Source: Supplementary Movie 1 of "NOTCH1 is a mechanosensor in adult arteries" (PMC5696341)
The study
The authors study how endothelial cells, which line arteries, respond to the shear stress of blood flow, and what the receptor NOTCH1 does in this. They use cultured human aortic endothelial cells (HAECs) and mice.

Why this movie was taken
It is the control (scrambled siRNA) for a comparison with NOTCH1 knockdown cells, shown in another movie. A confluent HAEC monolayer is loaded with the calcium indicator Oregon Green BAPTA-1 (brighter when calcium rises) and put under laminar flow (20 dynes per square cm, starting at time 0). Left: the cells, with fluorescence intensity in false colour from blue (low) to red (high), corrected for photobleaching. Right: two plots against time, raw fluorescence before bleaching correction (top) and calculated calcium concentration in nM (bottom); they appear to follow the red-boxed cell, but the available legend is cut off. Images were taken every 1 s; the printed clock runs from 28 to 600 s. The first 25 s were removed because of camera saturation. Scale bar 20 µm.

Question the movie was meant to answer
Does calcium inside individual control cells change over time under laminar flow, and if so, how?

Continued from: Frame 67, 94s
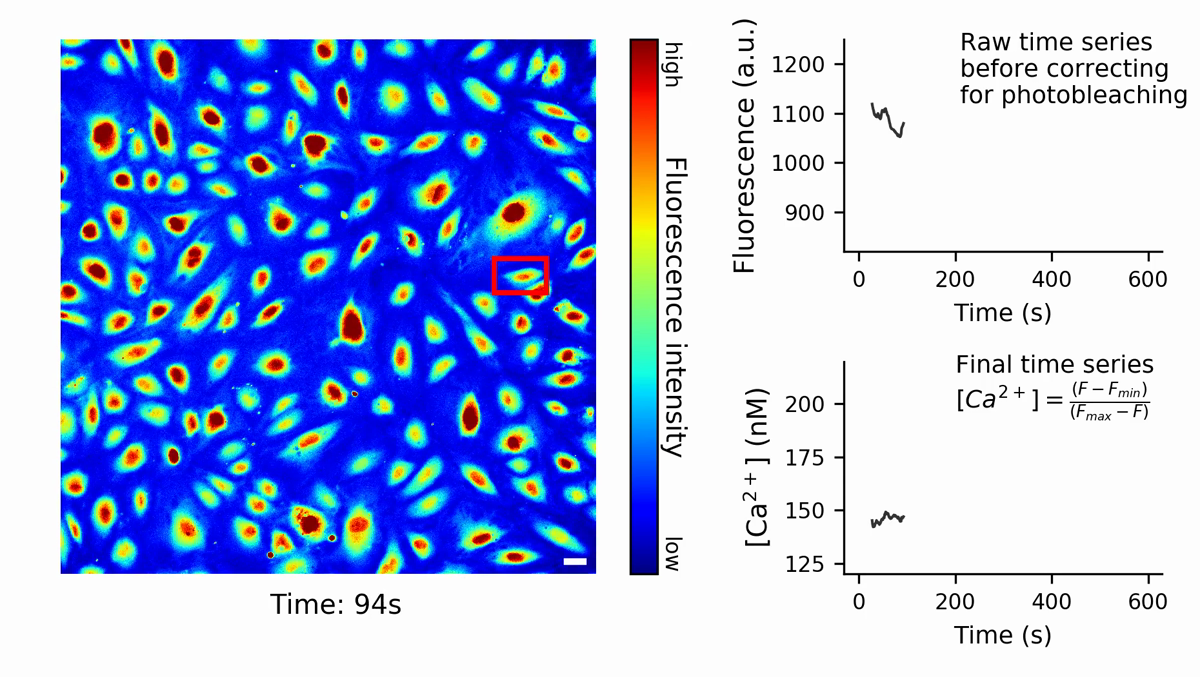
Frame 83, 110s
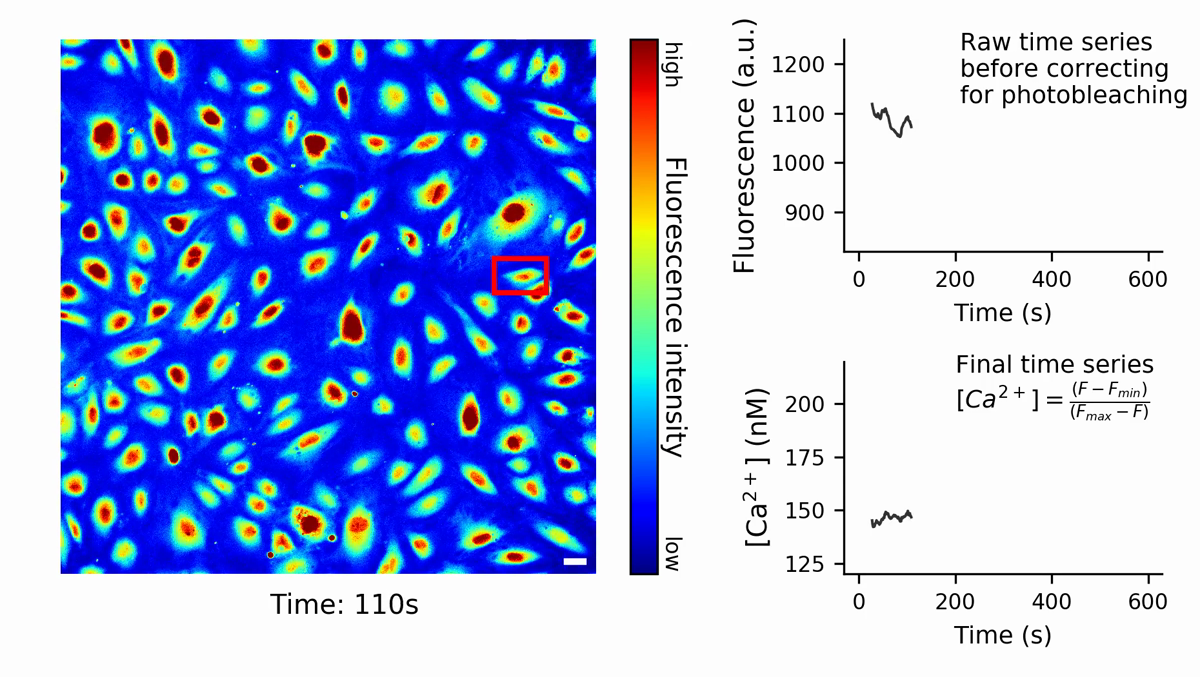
The cell near the sheet's right edge completes its spike, reaching its pre-spike level by about 99 s, some 13 s after its peak, and then holds it. No other cell flares or fades beyond flicker in these 16 s of unchanged shear, so the spike stayed confined to one cell. The cell that spiked at about 40 s has now stayed quiet for nearly a minute since recovering. If it is an oscillator it is a slow one; probably its IP3 level is too low to trigger regenerative release again, though this dye cannot show IP3.

The boxed cell's raw signal rises to about 1,090 near 100 s and then falls back to about 1,075, while its calculated calcium moves only within roughly 147 to 149 nM. The whole sheet brightens and dims with the same timing, so most of the raw swing is shared and the correction removes it. The small calcium crest that remains coincides with the raw one, so it may be a residue of that swing as easily as a slight excess of entry over pumping, and it is not a clear response.

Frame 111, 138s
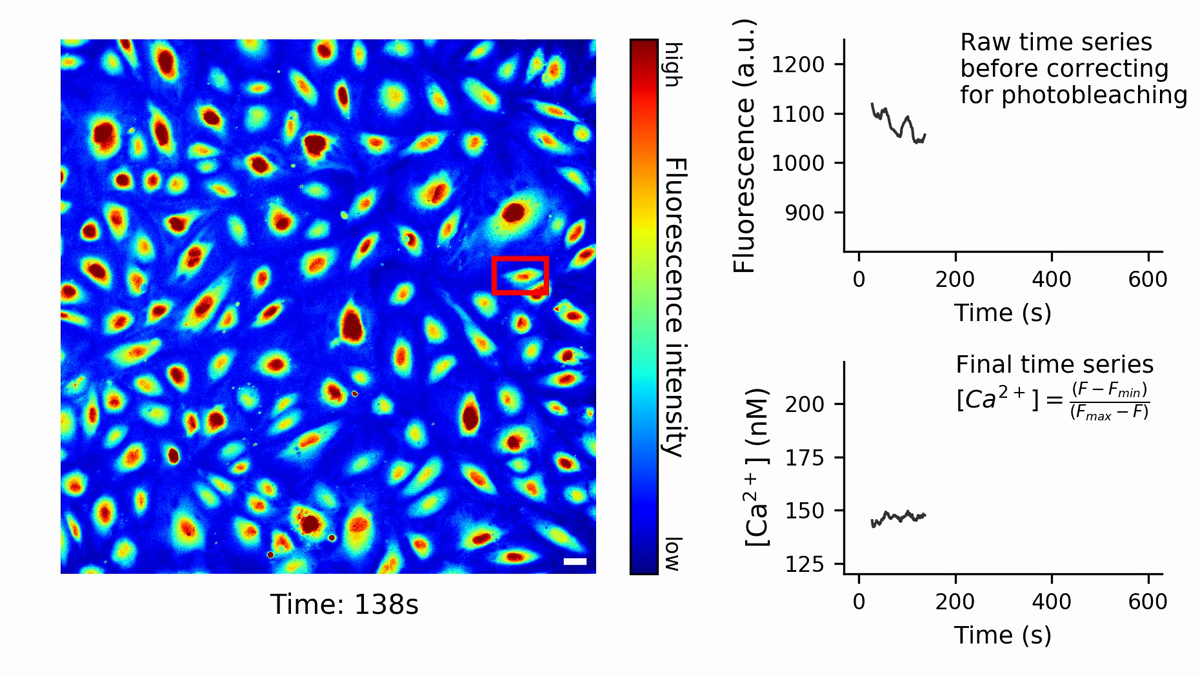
The endothelial cells hold their calcium steady for another 28 s of unchanged shear. No cell flares or fades relative to its neighbours, and the cell that spiked at about 40 s has stayed quiet for over 80 s since recovering. Its spike looks increasingly like an isolated release rather than one beat of a fast oscillation, while pumps elsewhere keep pace with entry and leak.

The boxed cell's calculated calcium dips to about 146 nM near 115 s and returns to about 148 nM, as raw signal falls to about 1,043, flattens and turns up to about 1,055. Its traces have now crested weakly near 55 s and again near 100 s. That might suggest a slow, weak calcium rhythm from alternating release and uptake, but the whole sheet, thin cytoplasm included, brightens and dims at the same times. Illumination or focus drift left partly uncorrected is therefore the better explanation, and two crests of a few nM are not an oscillation.

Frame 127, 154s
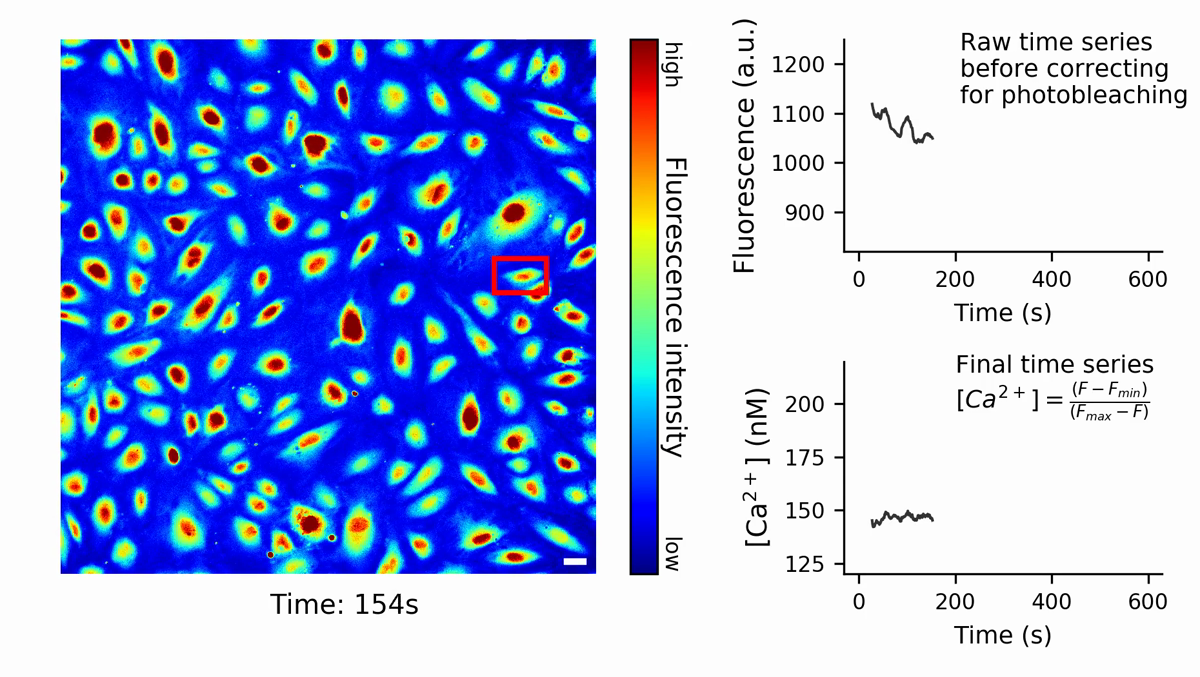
The endothelial cells keep their calcium steady for another 16 s of unchanged shear. No cell flares or fades relative to its neighbours, and the cell that spiked at about 40 s still has not fired again. Entry and leak therefore still appear matched by pumping across the sheet, with no regenerative release visible at whole-cell scale.

The boxed cell tests the slow rhythm suggested earlier, because crests near 55 s and 100 to 105 s would predict another at around 150 s. Its raw signal levels off near 1,055 to 1,060 and then slips to about 1,050, while calculated calcium stays near 147 to 148 nM before easing to about 145 nM. That is at most a faint, flattened crest, and it never leaves the cell's earlier range. Alternating release and uptake therefore gains little support here; small noise around a stable set point, or residual drift after correction, explains the trace at least as well.

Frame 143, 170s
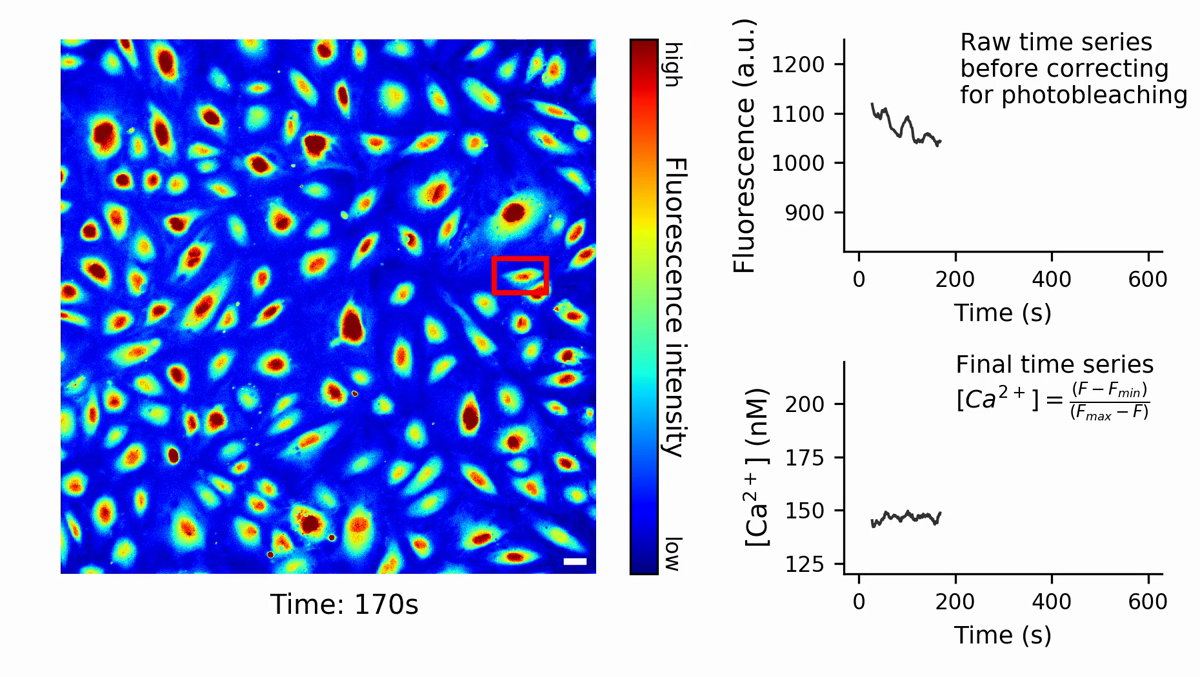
The endothelial cells still show no whole-cell calcium spike after another 16 s of shear. No cell flares or fades relative to its neighbours, and the cell that spiked at about 40 s remains silent, now nearly two minutes after recovering. Pumping still appears to match entry and leak across the sheet.

The boxed cell fluctuates a little more: calculated calcium dips to about 144 nM and then climbs to about 149 nM by 170 s, while raw signal falls to about 1,035 and recovers only to about 1,045. If the correction removes changes shared across the sheet, as suspected earlier, this upturn is more likely to belong to this cell, perhaps a brief excess of entry or release over pumping. However, it only reaches the top of the cell's earlier range, so noise or correction error remains possible. Whether it keeps rising beyond about 150 nM will decide if it is the start of a response.

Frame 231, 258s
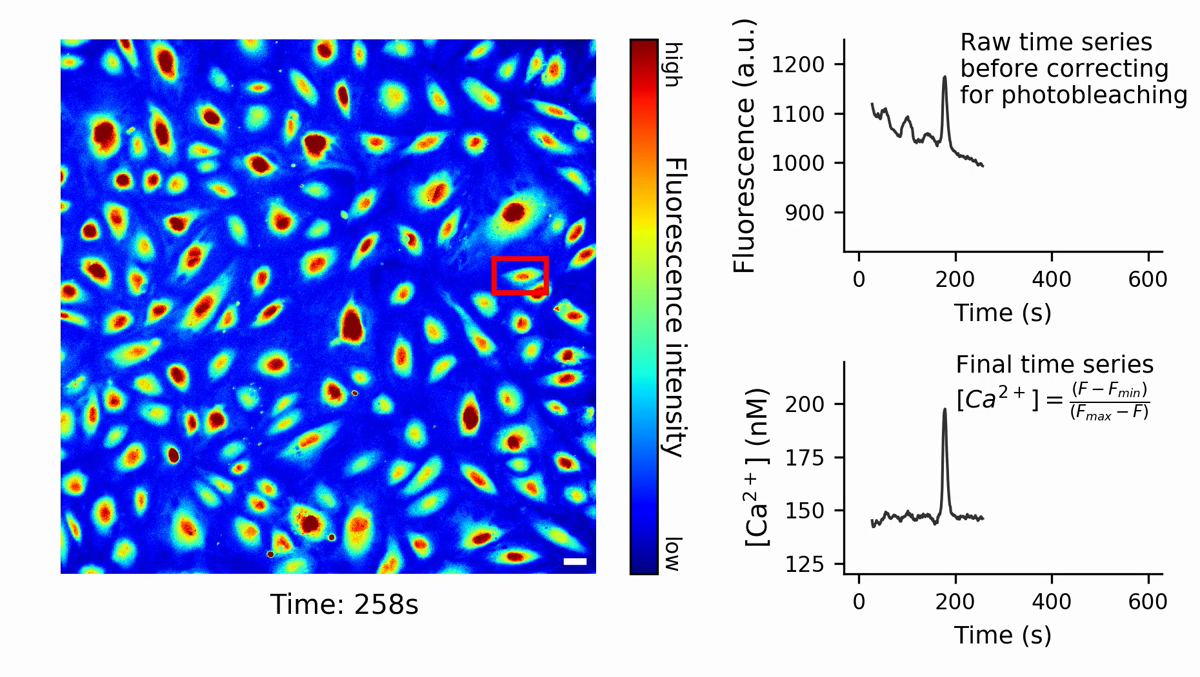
The boxed endothelial cell has now fired a clear calcium spike, about three minutes into steady shear. The small upturn at 170 s proved to be its foot: calculated calcium climbs from about 149 nM to about 197 nM by roughly 178 s, then falls most of the way back by about 190 s. Raw signal also jumps, to about 1,175, so bleaching correction did not create the event. This accelerating rise and prompt shut-off fit regenerative release, probably through IP3 receptors, followed by pump clearance; brief channel entry could also contribute. Because calcium then settles near 147 nM through 258 s, the spike left no sustained entry plateau, while the continuing raw decline is mainly bleaching. The adjacent cells stay flat throughout, so the release neither came from them as a visible wave nor recruited them.

A second cell, cut by the sheet's upper left edge, fires separately. Its signal climbs gradually from about 200 s, peaks near 220 s and is back by about 232 s. Its slower approach suggests that leak and release take longer there to become regenerative, although part of the cell lies outside the view.

These spikes are far apart in space and time, and come more than two minutes after the one left of centre, so responses are asynchronous under the same flow.

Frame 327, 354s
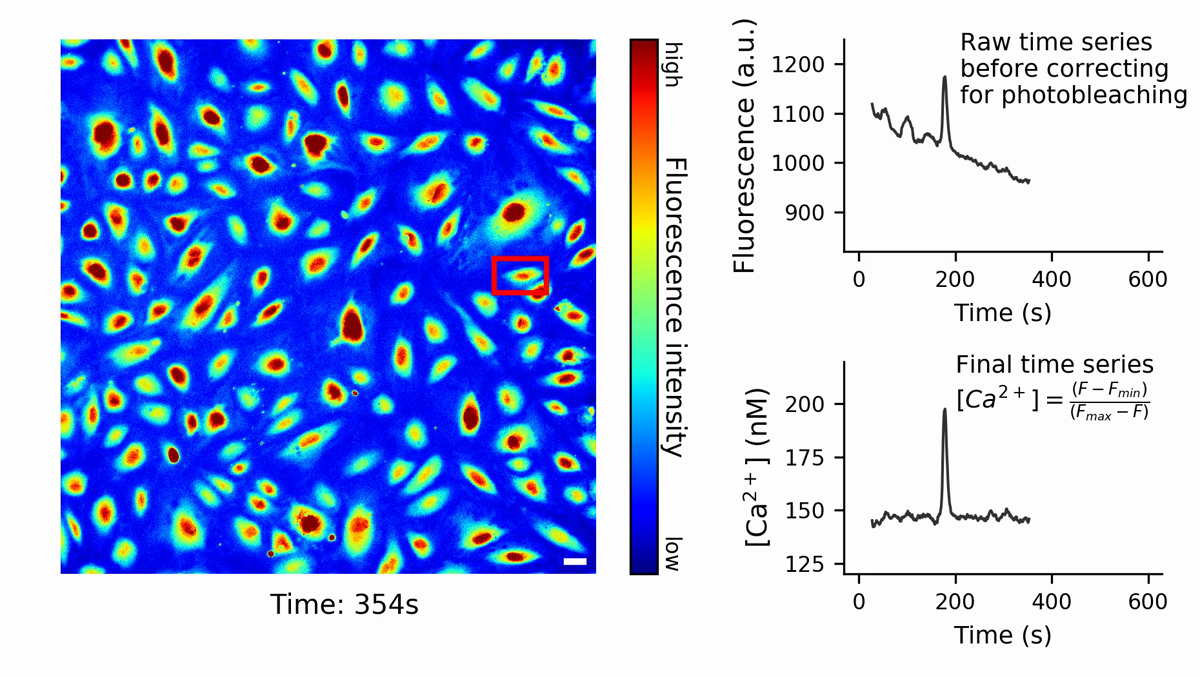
Two other endothelial cells spike while the boxed cell stays near its set point, almost three minutes after its own spike. The cell at the upper left edge fires again, peaking near 289 s, about 70 s after its previous peak and somewhat lower, so it can reset and release repeatedly. A small rounded cell below and right of the sheet's centre then jumps within about 2 s at 302 to 304 s and recovers by about 315 s. Its neighbours do not follow. Abrupt in one cell and gradual in the other, both events are self-limiting, as expected of release shut off and cleared by pumps.

The boxed cell's calculated calcium makes two small bumps, to about 150 nM near 273 s and near 307 s, then settles at about 145 to 146 nM. Its raw signal slopes from about 995 to 960, mostly bleaching. The bumps are only about a tenth of the spike's size, but the cell also brightens slightly relative to the sheet at those times, so they are probably its own. They could be small releases too weak to recruit enough IP3 receptors, since the real spike also began from about 149 nM, though noise remains possible. If this cell oscillates, its period exceeds about 175 s.

Spikes in this control sheet are therefore sparse and brief, without a sustained rise.

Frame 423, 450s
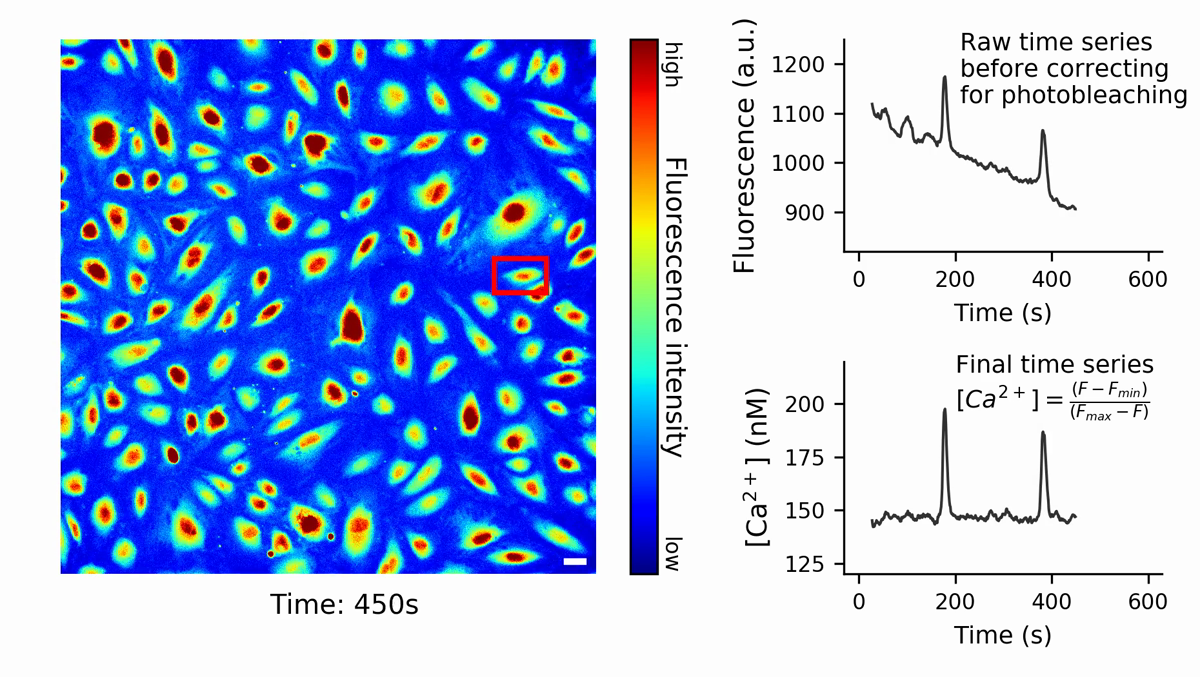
The boxed endothelial cell has fired a second calcium spike, so it can reset and respond repeatedly under unchanged flow. Its calculated calcium rises from about 146 nM to 187 nM near 382 s and is almost back to baseline by about 396 s. Raw signal peaks too, near 1,065, and the brief shape closely matches the first spike. This fits another regenerative, probably IP3-receptor, release followed by pump clearance; the slightly lower peak could mean incomplete store refilling, but two spikes cannot show a trend. The adjacent cells again stay flat, so this spike too was confined to one cell.

The gap is about 204 s, consistent with a slow oscillator or irregular firing. A regular rhythm would predict another spike near 585 s. The earlier bumps to about 150 nM did not lead directly to this spike, which weakens the idea that reaching about 149 nM is enough to trigger one.

The boxed cell's calcium then wavers between about 144 and 150 nM. From about 441 s a different cell, at the sheet's left edge near its upper corner, brightens steadily and is still rising at 450 s, probably the slow foot of a separate release.

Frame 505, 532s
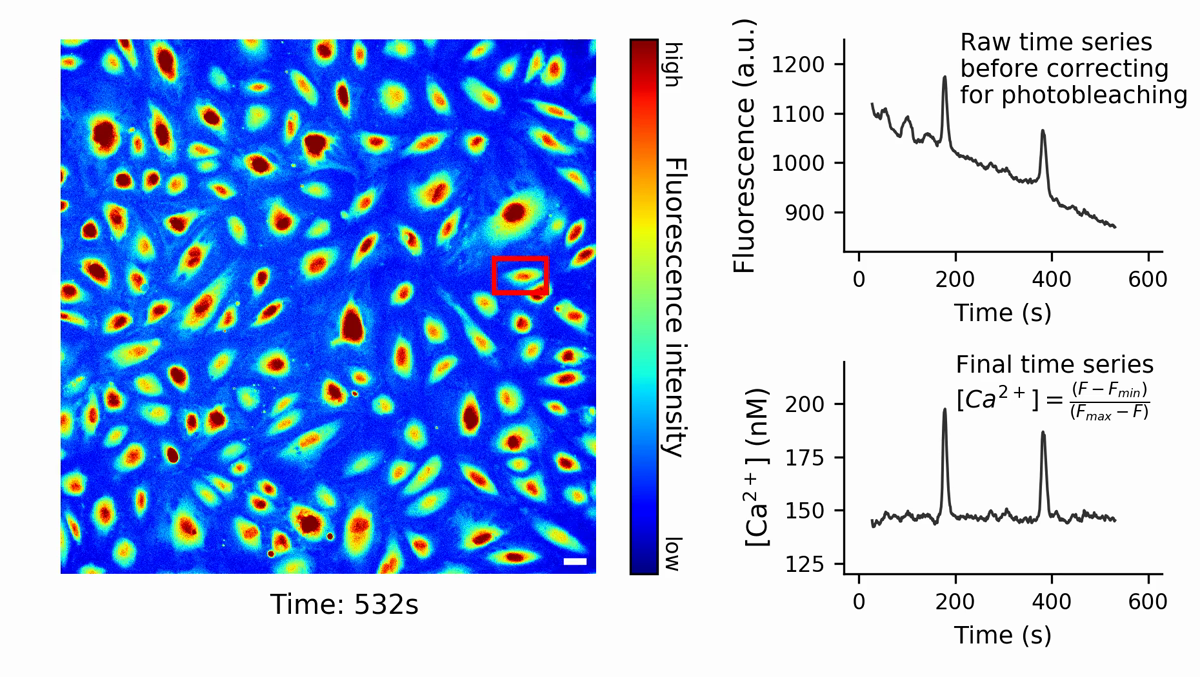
A different endothelial cell now does the firing, while the boxed cell is between spikes. The cell at the left edge near the upper corner peaks at about 454 s, recovers by about 466 s and fires again, more weakly, near 510 s. Two releases 56 s apart show that a cell can repeat much faster here than the boxed cell does; the smaller second one could mean partly refilled stores. A cell cut by the lower edge also rises weakly around 486 s.

The boxed cell's calcium is held near its set point for almost 140 s after its second spike ended. It makes one small bump to about 149 nM near 468 s, then settles around 146 to 147 nM, while raw signal falls from about 908 to 870, probably mostly from bleaching. The bump resembles those near 273 and 307 s and likewise leads to no spike. If it is a small release that failed to become regenerative, firing probably also depends on IP3 level, store filling or receptor recovery, none of which this dye shows.

A spike near 585 s is still the test of a regular rhythm. The whole displayed sheet brightens slightly from 450 to 532 s, thin areas included, but the boxed cell's calcium does not rise, so this is more likely overcorrected bleaching than a lasting calcium increase.

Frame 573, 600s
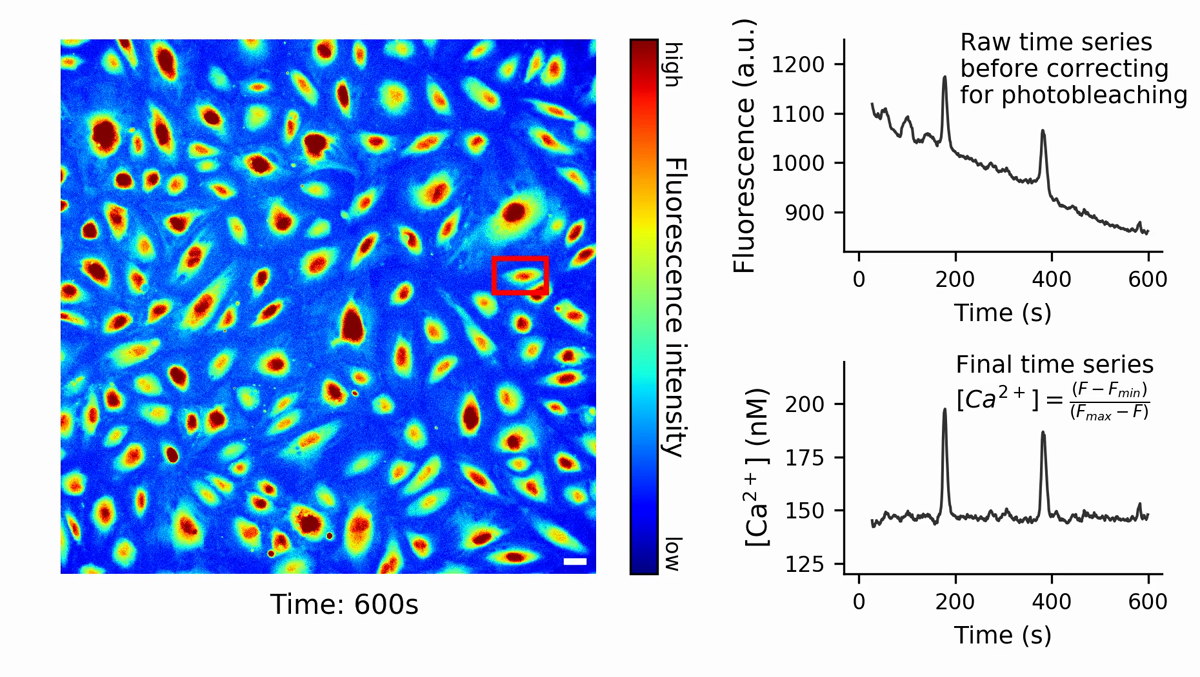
The boxed endothelial cell does not fire a third full spike, but it makes a small, sharp calcium rise almost exactly when a regular rhythm predicted one. Calculated calcium climbs from about 146 nM to 153 nM near 582 s and is back by about 588 s; raw signal bumps too, and the adjacent cells do not, so neither bleaching correction nor a sheet-wide shift created it. This is the largest of its small bumps, yet only about a sixth of the spikes' rise. It may be a release that began on schedule but failed to become regenerative, perhaps because stores or IP3 were low. Coincidence remains possible, so a fixed rhythm is not established.

No other cell fires a full spike after 532 s; one small cell left of the centre brightens weakly around 567 s. Over ten minutes, calcium in these control cells does change under steady flow: a crowd of transients in about a tenth of the cells within the first 25 s of the record, then sparse, brief, asynchronous spikes around a stable set point, some of them repeated in the same cell. That decline could be settling after flow onset and is the pattern to compare with NOTCH1 knockdown, although without a pre-flow record the movie cannot show that shear causes the spikes.

